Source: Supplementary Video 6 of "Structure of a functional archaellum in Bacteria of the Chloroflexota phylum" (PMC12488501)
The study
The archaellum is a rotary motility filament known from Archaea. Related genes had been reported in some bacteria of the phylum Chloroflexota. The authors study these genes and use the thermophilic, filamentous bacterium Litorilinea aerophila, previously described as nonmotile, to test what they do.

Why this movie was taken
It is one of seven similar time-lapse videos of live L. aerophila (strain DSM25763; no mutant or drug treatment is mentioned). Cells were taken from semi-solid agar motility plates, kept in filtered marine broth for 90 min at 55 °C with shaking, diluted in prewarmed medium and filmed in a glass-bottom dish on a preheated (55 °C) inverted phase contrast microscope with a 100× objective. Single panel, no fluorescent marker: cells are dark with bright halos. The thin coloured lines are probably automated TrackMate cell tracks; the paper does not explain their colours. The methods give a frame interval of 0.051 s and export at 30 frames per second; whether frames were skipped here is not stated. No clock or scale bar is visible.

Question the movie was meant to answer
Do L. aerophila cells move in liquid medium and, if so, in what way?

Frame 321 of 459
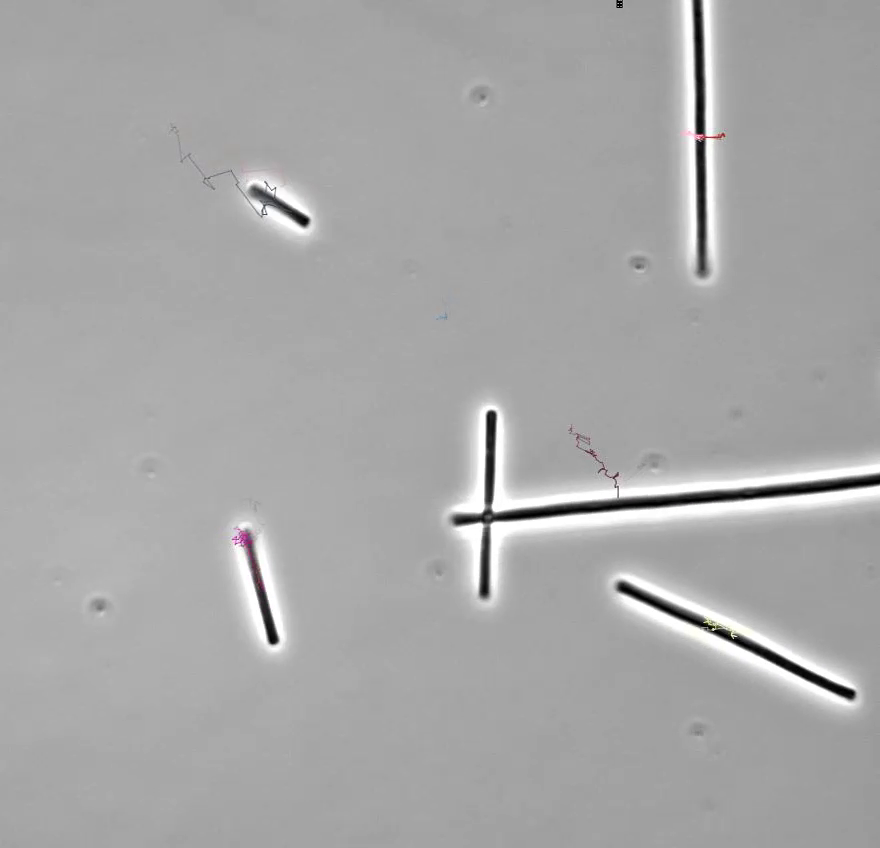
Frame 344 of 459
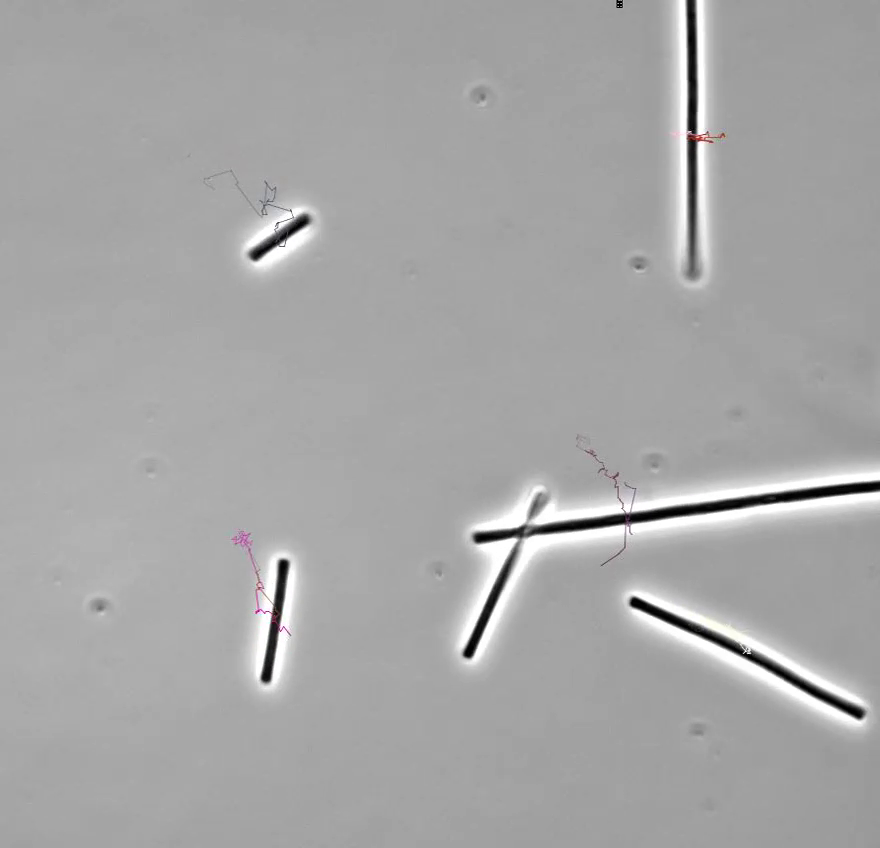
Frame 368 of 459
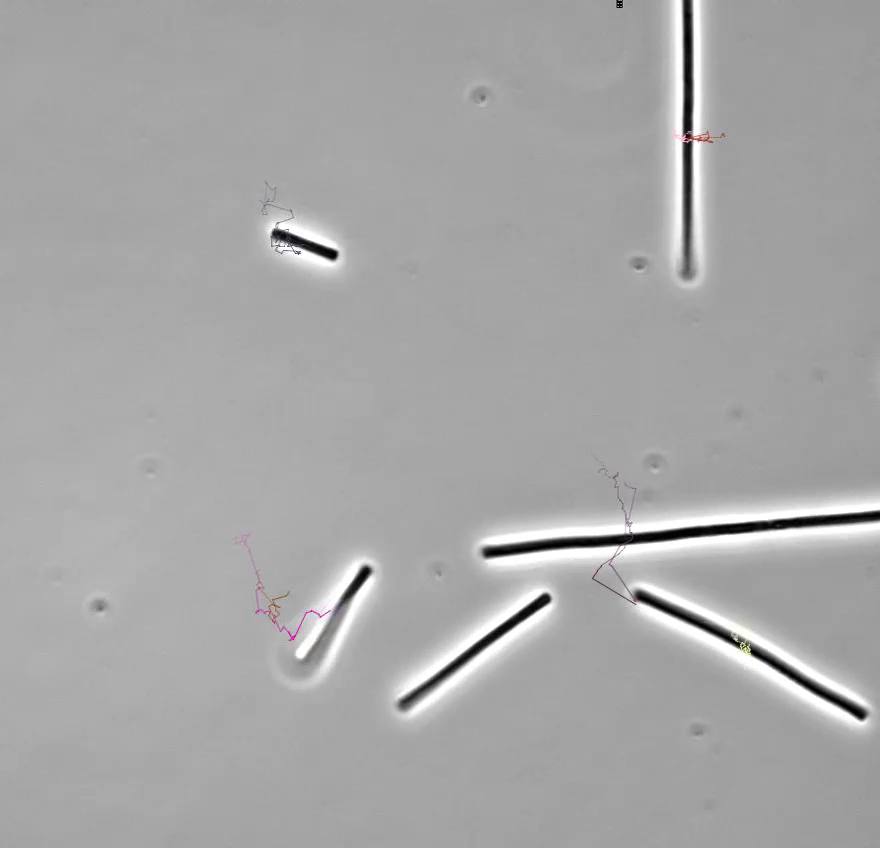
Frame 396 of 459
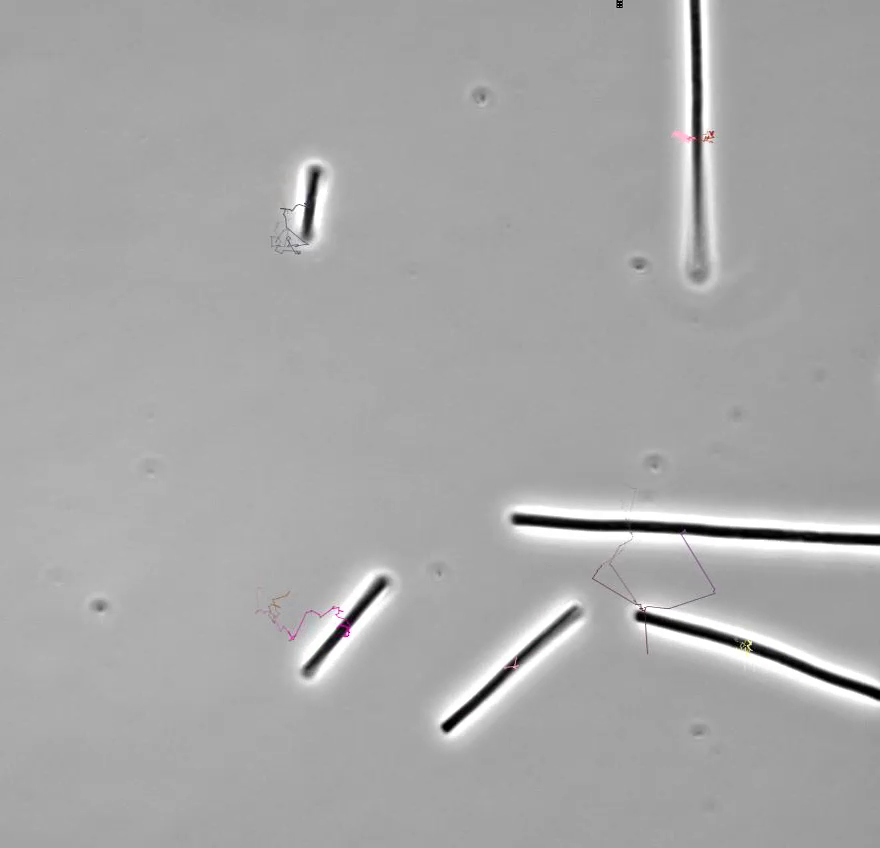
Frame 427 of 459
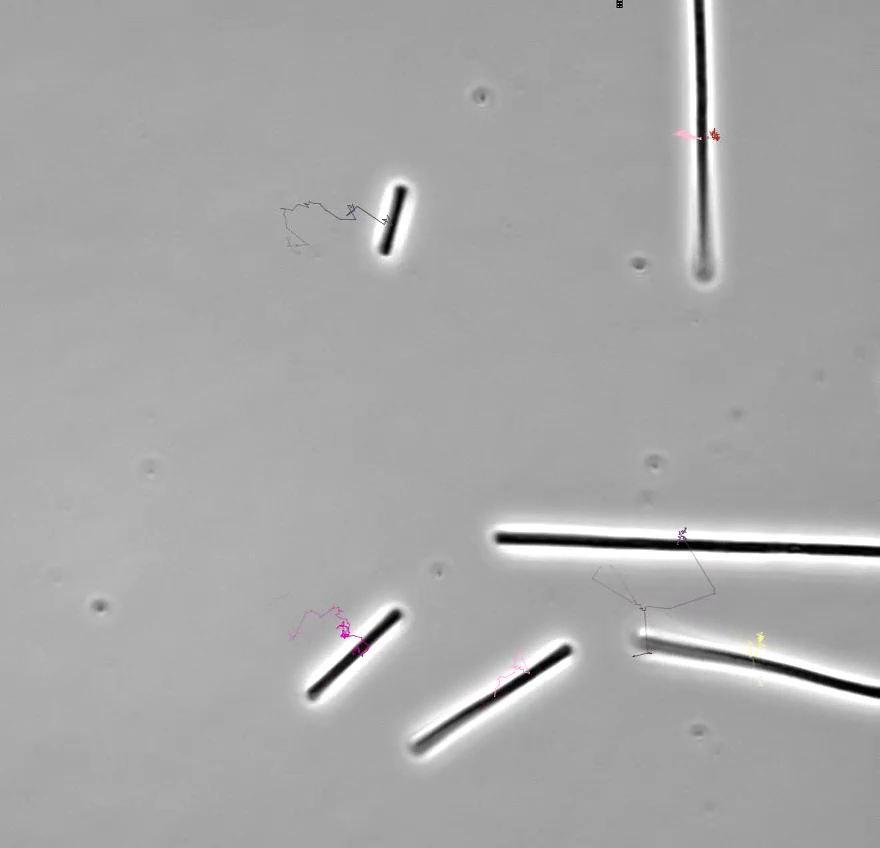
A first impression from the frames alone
The run's end coincides with changes of motion in several other filaments, as if a current changed. Seen: between about frames 368 and 396 the run filament stops advancing, the upper short filament (which had moved steadily away from its entry corner since about frame 210) moves back, the tip of the longest filament reverses course, and the held filament begins swinging back from its extreme position. Inference: near-simultaneous changes in separated bodies fit the end or turn of a flow pulse, for instance convection in the heated dish. The notes treat the halt mainly as thrust stopping; this coincidence is the strongest argument against that reading.

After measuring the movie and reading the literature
Filament turns show no strong shared current change
In this one movie four of six bacterial filaments turn or stall at about the same stage, but the turns do not cluster more tightly than chance and do not add up to a large shared change of current, although a weak one would have been missed.

The first reader proposed that when the run filament halted, the whole field changed motion together, as if a current had ended. If true, the movie's best run would be passive transport. Beads, a nonmotile control and other heights are missing, so the cause of any single turn stays untested, and a current change below about 1 px/frame cannot be excluded.

Seen: in one movie, 4 of 6 tracked filaments turn or stall in this period. The held filament reaches its extreme at 354-363, the upper short one moves back from about 356-364, the run filament stalls from about 362-375, and the longest filament's end reverses at about 373. The lower-right filament does not respond and the left short one does not move back.

Is this more than coincidence? Strongest change points fall at 362 (run), 362 (held) and 373 (longest), but three of six within 11 frames is expected by chance in 18-46% of trials. A current stopping should slow the free bodies together. In the four others combined, the vertical change at 360-380 is -0.03 to -0.57 +/- 0.47 px/frame. The same measurement finds an inserted stop of 2 px/frame or more in 17 of 17 placements, and the run filament lost 2.4-3.4; stops of 1 px/frame are found only 29% of the time. An all-channel scan peaks at 374 (p = 0.16 or 0.015); without the run and longest filaments nothing remains (p = 0.81-0.99).

Against this reading: the run and held filaments share frame 362, the upper short one changes across its own axis at 363 (uncorrected p = 0.009), and the left short and longest filaments were correlated before the event (p = 0.018).

What is left is local and modest. The run filament's axial velocity fell from 2.83 +/- 0.50 to -0.55 +/- 0.72 px/frame as it rotated and left the longest filament, with no measurable sideways change. That is one body, p = 0.012-0.017 before correction for eight tests, so chance, thrust and contact all remain open.

The reader's wider suspicion of flow has some basis: all eight net drift components of the other free bodies point right or down, and motion is otherwise close to a random walk. Thermal drift and Brownian motion in heated microscopy are well known. The source passages, Fig. 4 and Supplementary Information contain no flow analysis; the reporting summary gave no readable text. Synchrony could not be tested in the 5 other movies opened.

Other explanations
1. Common flow pulse ending at 354-396 (first reader): about 10%. For: C and H change at 362 and B (body frame) at 363; one of two nulls for the all-channel scan gives p = 0.015. Against: no common velocity change in 4 bodies, mixed signs, turns again by B and L by 386-398, six-body clustering p = 0.18-0.46. Not excluded: a change below about 1 px/frame, or sheared or height-dependent flow.
2. C's stall is chance in a drifting random walk: about 35-40%. For: 45-frame vertical stall p = 0.18; axial result does not survive correction for 8 tests. Against: axial CUSUM p = 0.012-0.017 uncorrected; axial stall p = 0.04.
3. C's thrust stopped or reversed: about 30%. For: 1 body, axial change with little sideways change. Against: post hoc, no filament visible, no nonmotile control.
4. Release from L or crowding near M: about 25%. For: stall follows separation by about 5-15 frames; C-L correlation. Against: C ran as fast before contact (axial 2.85 +/- 0.73 at 181-265).
5. Stage drift or dropped frames at the event: <3%; static specks stay put.
2-4 are ways of explaining C's stall and can overlap.

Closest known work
PMC9069135 (opened, passages): B. subtilis motility in a heated microscope. Same: thermal drift and Brownian motion compete with swimming; it cites a report that convection hampered tracking above 40 C and selects cells moving against drift. Differs: other organism and optics, bulk currents, no synchronous turn of filaments. Left as new: nothing established; only this movie's failure to show a large common change.
PMC12488501 (source, opened, passages): same movie, no flow analysis.
PMC13319060 (opened, passages): L. aerophila envelope; cites the swimming result, no tracks found in the passages read.
PMC5435708 (not opened; search result only): E. coli cell length and direction control; loosely related.

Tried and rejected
My first wording, that the turns are plainly not simultaneous, was narrowed: C and H share change frame 362 and L follows at 373, but this clustering is no tighter than chance. The claim that C's axial stall is significant was weakened, since it fails correction for 8 tests. Memory failure; dark-core segmentation replaced by halo masks and a rod fit; faulty injection control redone; lag-20 correlations (12 steps) ignored; speeds in um/s not given because this file has no clock or scale bar.

